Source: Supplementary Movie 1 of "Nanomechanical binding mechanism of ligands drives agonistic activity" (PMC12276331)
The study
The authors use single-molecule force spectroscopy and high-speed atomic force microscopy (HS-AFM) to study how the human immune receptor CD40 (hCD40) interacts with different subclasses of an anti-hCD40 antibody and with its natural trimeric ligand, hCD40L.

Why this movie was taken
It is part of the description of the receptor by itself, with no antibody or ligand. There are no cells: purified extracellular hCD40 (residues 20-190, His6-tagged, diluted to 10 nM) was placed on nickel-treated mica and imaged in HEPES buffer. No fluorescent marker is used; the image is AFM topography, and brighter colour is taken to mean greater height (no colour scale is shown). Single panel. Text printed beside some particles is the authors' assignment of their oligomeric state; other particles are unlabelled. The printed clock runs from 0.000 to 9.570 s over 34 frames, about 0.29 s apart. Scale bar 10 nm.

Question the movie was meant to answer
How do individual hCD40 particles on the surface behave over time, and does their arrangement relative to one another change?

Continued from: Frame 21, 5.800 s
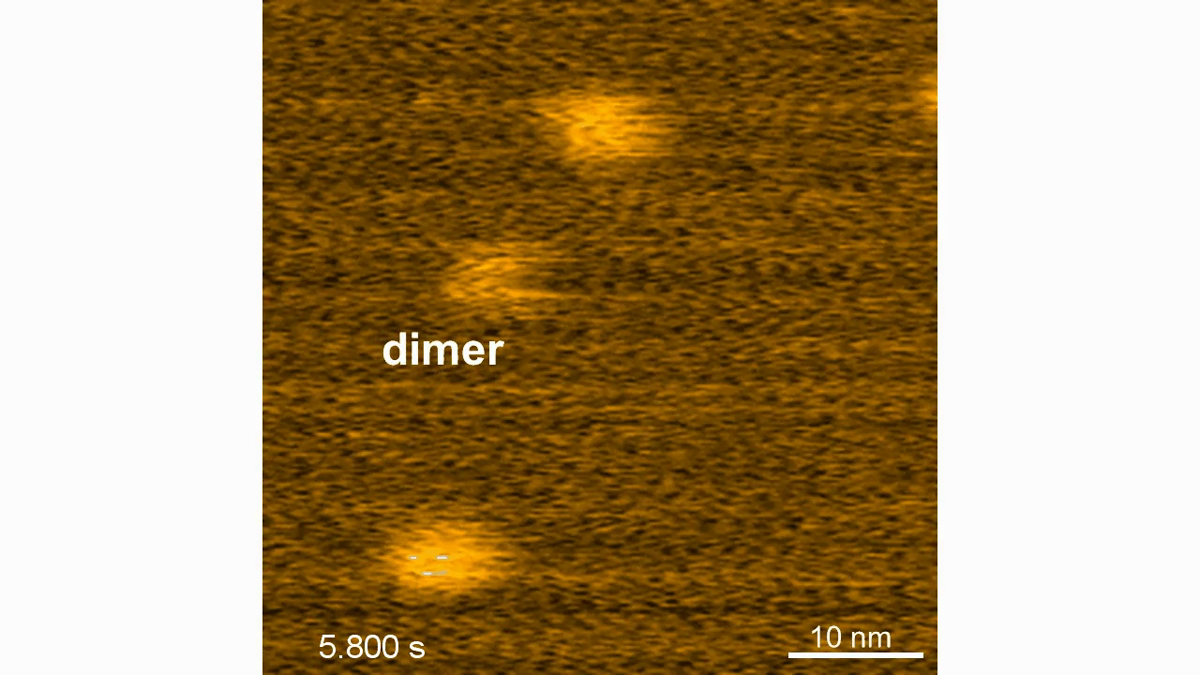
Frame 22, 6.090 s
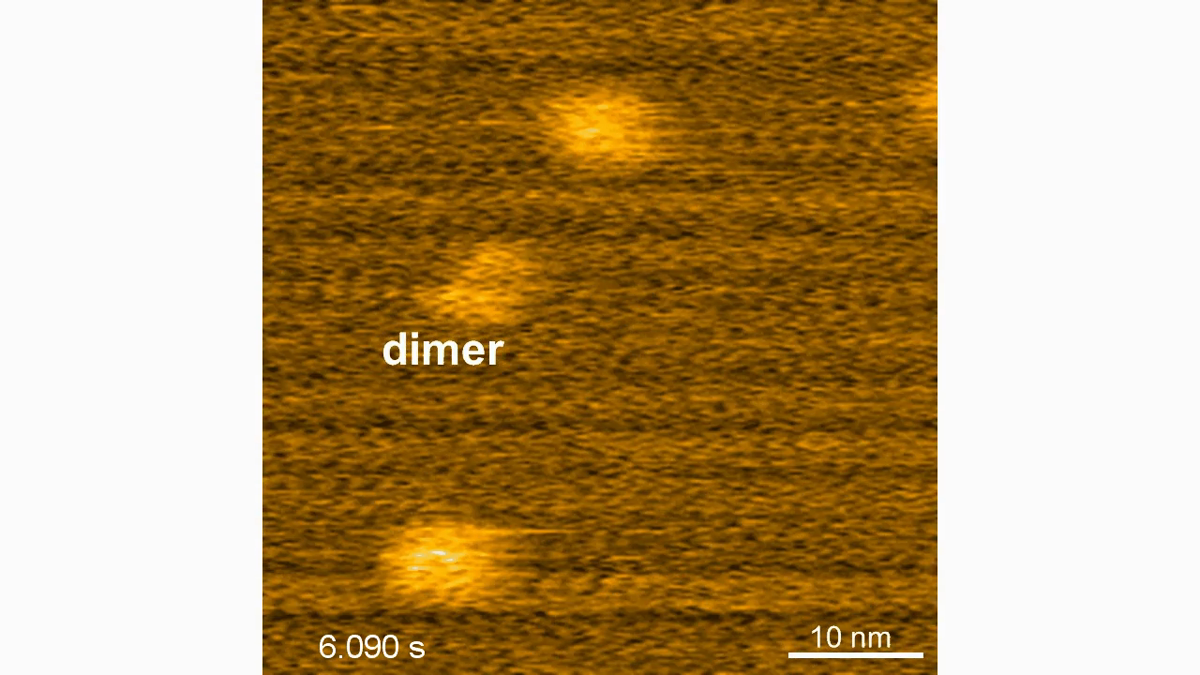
The CD40 dimer stays associated, about 3.2 s after compacting, and the two ectodomains now lie more extended along their oblique axis. The fork is no longer clear, but the compact form has not returned either: the pair is roughly 8 nm long and 5–6 nm across, with a faint hint of two raised parts 3–4 nm apart and no bare substrate between them. The lower end now projects more than 1 nm beyond its earlier edge.

This elongation runs across the scan lines, so a streak does not explain it. It deepens a tilt the pair has shown in most scans since 4.06 s, so it looks like more of the same swivel, not a new kind of shape. It would fit two receptors pivoting or spreading about a small contact while their surface anchors hold, and a broad, two-part outline is harder to square with a lone remaining monomer. One scan does not yet establish a lasting extension. The taller particles keep their places apart from a slight shared drift, and no freed receptor appears.

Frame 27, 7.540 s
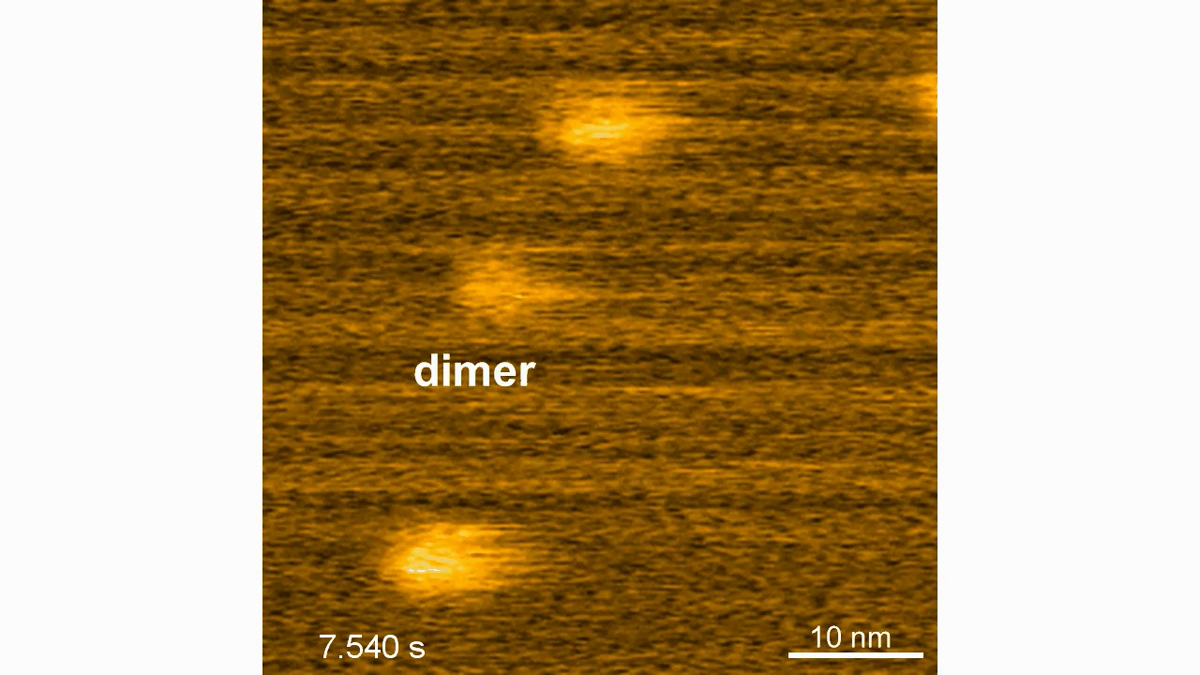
The CD40 pair stays a single particle, about 4.6 s after compacting, but it changes arrangement. At 6.38 s it is still extended and oblique, about 8–9 nm long, and looks forked, with an upper ridge and a lower part joined at one side. By the next scan the lower projecting end has drawn in by 2–2.5 nm, while the taller particles hardly shift, and the oblique tilt that had lasted since about 4 s is largely gone. Both changes hold through 7.54 s, so this is more than one-scan flicker. The body is now roughly 5–6 nm across, apart from streaks along the scan.

The outer ectodomain probably pivoted in against its partner after a surface contact slipped, as a flexible two-receptor contact would allow. Loss of one receptor into the buffer is a weaker explanation: the particle's footprint and apparent volume do not fall at the change, no freed receptor appears on the mica, and the authors still call it a dimer. The fork's return makes poor tracking a less likely reason for it, though noise remains possible.

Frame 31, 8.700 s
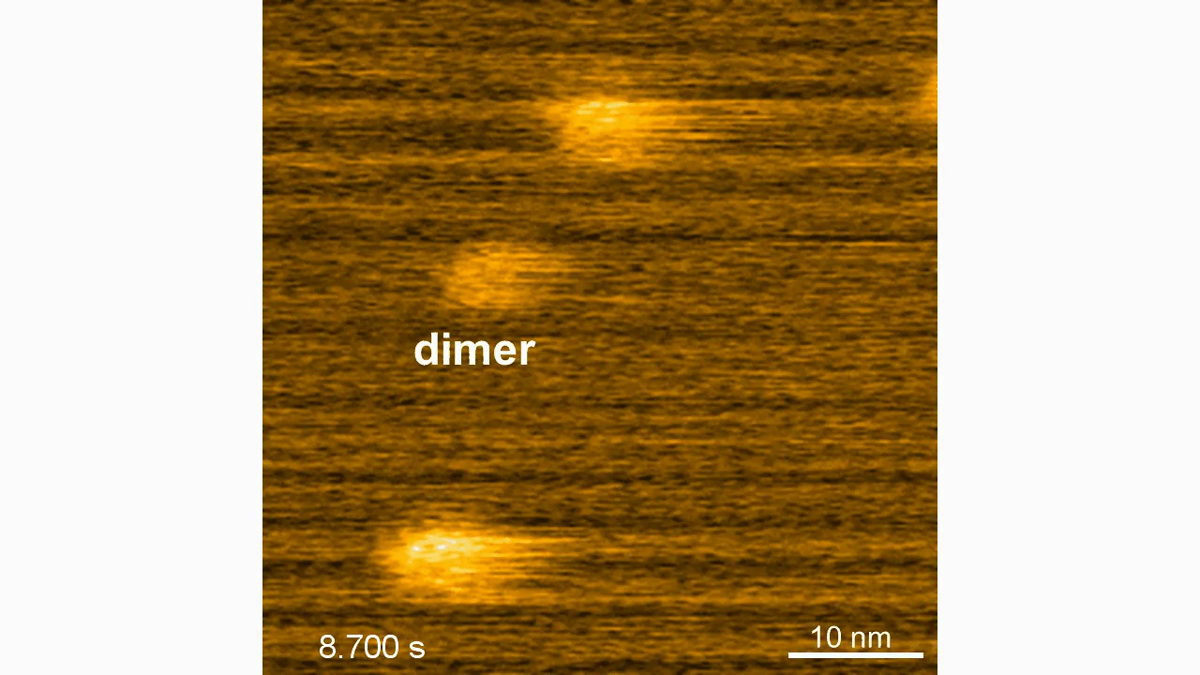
The CD40 pair stays one particle, now about 5.8 s after compacting, but its drawn-in arrangement does not fully last. The edge that pulled in after 6.38 s stays in through 8.12 s, about 1.5 s, then moves back out by about 1 nm at 8.41–8.70 s, to where it lay before the pair extended. A slight tilt in the earlier direction returns with it. The shift is small, but larger than the scatter of the taller particles' edges. The outer receptor therefore probably moves between footholds, against its partner or on the mica, instead of locking into a tighter seat.

The forked, projecting form seen at 6.38 s has not returned in any scan. The outline still flickers, shallower at 8.12 s, squarer at 8.41 s and a broader oval at 8.70 s, as slight rocking or scan noise would make it.

No lobe separates and no receptor lands on or leaves toward the bare substrate. The particle remains lower than its two unlabelled neighbours, which also hold position. A compact lone receptor would look equally stable, so persistence supports the dimer label without confirming two subunits; the particle's size, still about twice the first monomer's apparent volume, is better evidence.

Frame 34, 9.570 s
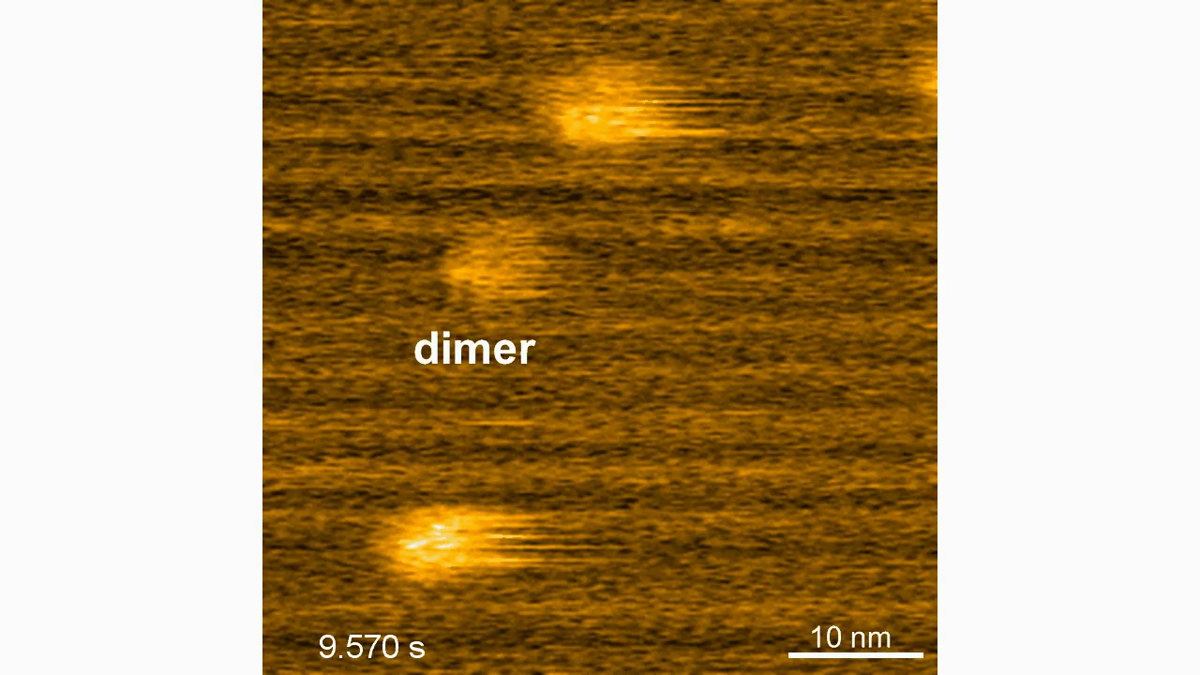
The CD40 pair stays associated to the end of the recording, so the compact state has lasted at least 6.7 s without ligand or antibody, more than twice the time the receptors took to meet and pack together. Its outer edge stays about 1 nm further out than at 7.54 s, so the receptors keep the looser of their two compact settings. The outline still flickers, flatter at 9.28 s (about 4–5 nm across the scan lines) and fuller but ragged at 9.57 s. The two ectodomains may be rocking, but this change reverses within one scan and the taller particles also vary. A slight shift is shared by all particles and is drift.

No release is ever seen, so the contact's lifetime has only a lower limit and its strength remains open. The sequence of approach, side-by-side pause and lasting compaction favours CD40 self-association on this surface. Loss of the second receptor looks unlikely, because the particle keeps about twice the first monomer's apparent volume, but the two subunits are not steadily resolved and never move jointly. One event cannot show how often membrane-anchored CD40 pairs on cells.

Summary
CD40 is a TNF-receptor-family protein that signals on cells when trimeric CD40L gathers several receptors. Here isolated ectodomains, without membrane anchors or tails, lie on nickel-treated mica, probably held by their His-tags, so the movie tests association but not signalling. At 0.000 s two monomers are about 9 nm apart. One first moves round its nearly stationary neighbour, then toward it, reaching just under 8 nm by 0.580 s and about 5 nm by 1.450 s. The two then stay side by side as distinct lobes through 2.610 s. At 2.900 s they become one compact particle, labelled a dimer. From 4.060 s its long axis tilts opposite to the line that had joined the monomers, and it is most extended at 6.090–6.380 s. It then draws in by 2–2.5 nm and loses most of the tilt until about 8.1 s, before its edge moves back out by about 1 nm. No separation is seen over about 6.7 s. Two taller, unlabelled particles keep their places apart from shared drift. The sequence favours ligand-independent self-association, as reported for CD40 on cells (PMC5386471), probably helped by confinement on the surface.

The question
Largely answered. The arrangement clearly changes: two separate receptors (0.000 s) approach and touch, or come closer than the tip can resolve (1.450–2.610 s), then form one particle (2.900 s) that persists to 9.570 s. Individual particles also differ: one monomer moves, while its neighbour and the two taller particles stay put once shared drift is discounted. The compact particle probably contains both receptors: scaled to the taller particles, its apparent volume is about twice the first monomer's and 1.2–1.8 times the second's, and it is wider across the scan lines than either. This is not proof, because the colour scale is uncalibrated, its two subunits are not steadily resolved, and it never separates again or diffuses as a unit. In the study's companion recording of CD40 alone, a particle labelled dimer leaves a larger assembly and stays in one piece as it moves off, so such pairs can travel as a unit and assembly is reversible. One event here gives no binding rate, affinity or lifetime.

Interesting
1. *Contact precedes compaction.* The receptors wait side by side for over a second, then compact within one 0.29 s scan. A surface anchor may have to release, or a domain rotate, before they fit together. Moderate confidence in the sequence, low in the cause. Collect many events, and vary anchoring and tip force.

2. *The pair may swivel about a flexible contact.* Its tilt reverses after compaction, holds in most scans for over 2 s, deepens, is largely lost at 6.670 s and partly returns near 8.4 s, while the taller particles show no such change. Moderate confidence that the outline reorients, low that this is domain pivoting and not exchange of surface footholds. Use faster scans, and mutate the membrane-distal domain to see whether pairing or pivoting changes.

3. *The taller particles neither move nor visibly exchange subunits.* Each has roughly three to four times a monomer's apparent volume, so they may be small oligomers with more anchors, or upright receptors. Confident that they stay put, low on identity. Calibrate heights against known oligomers and measure solution mass by mass photometry.

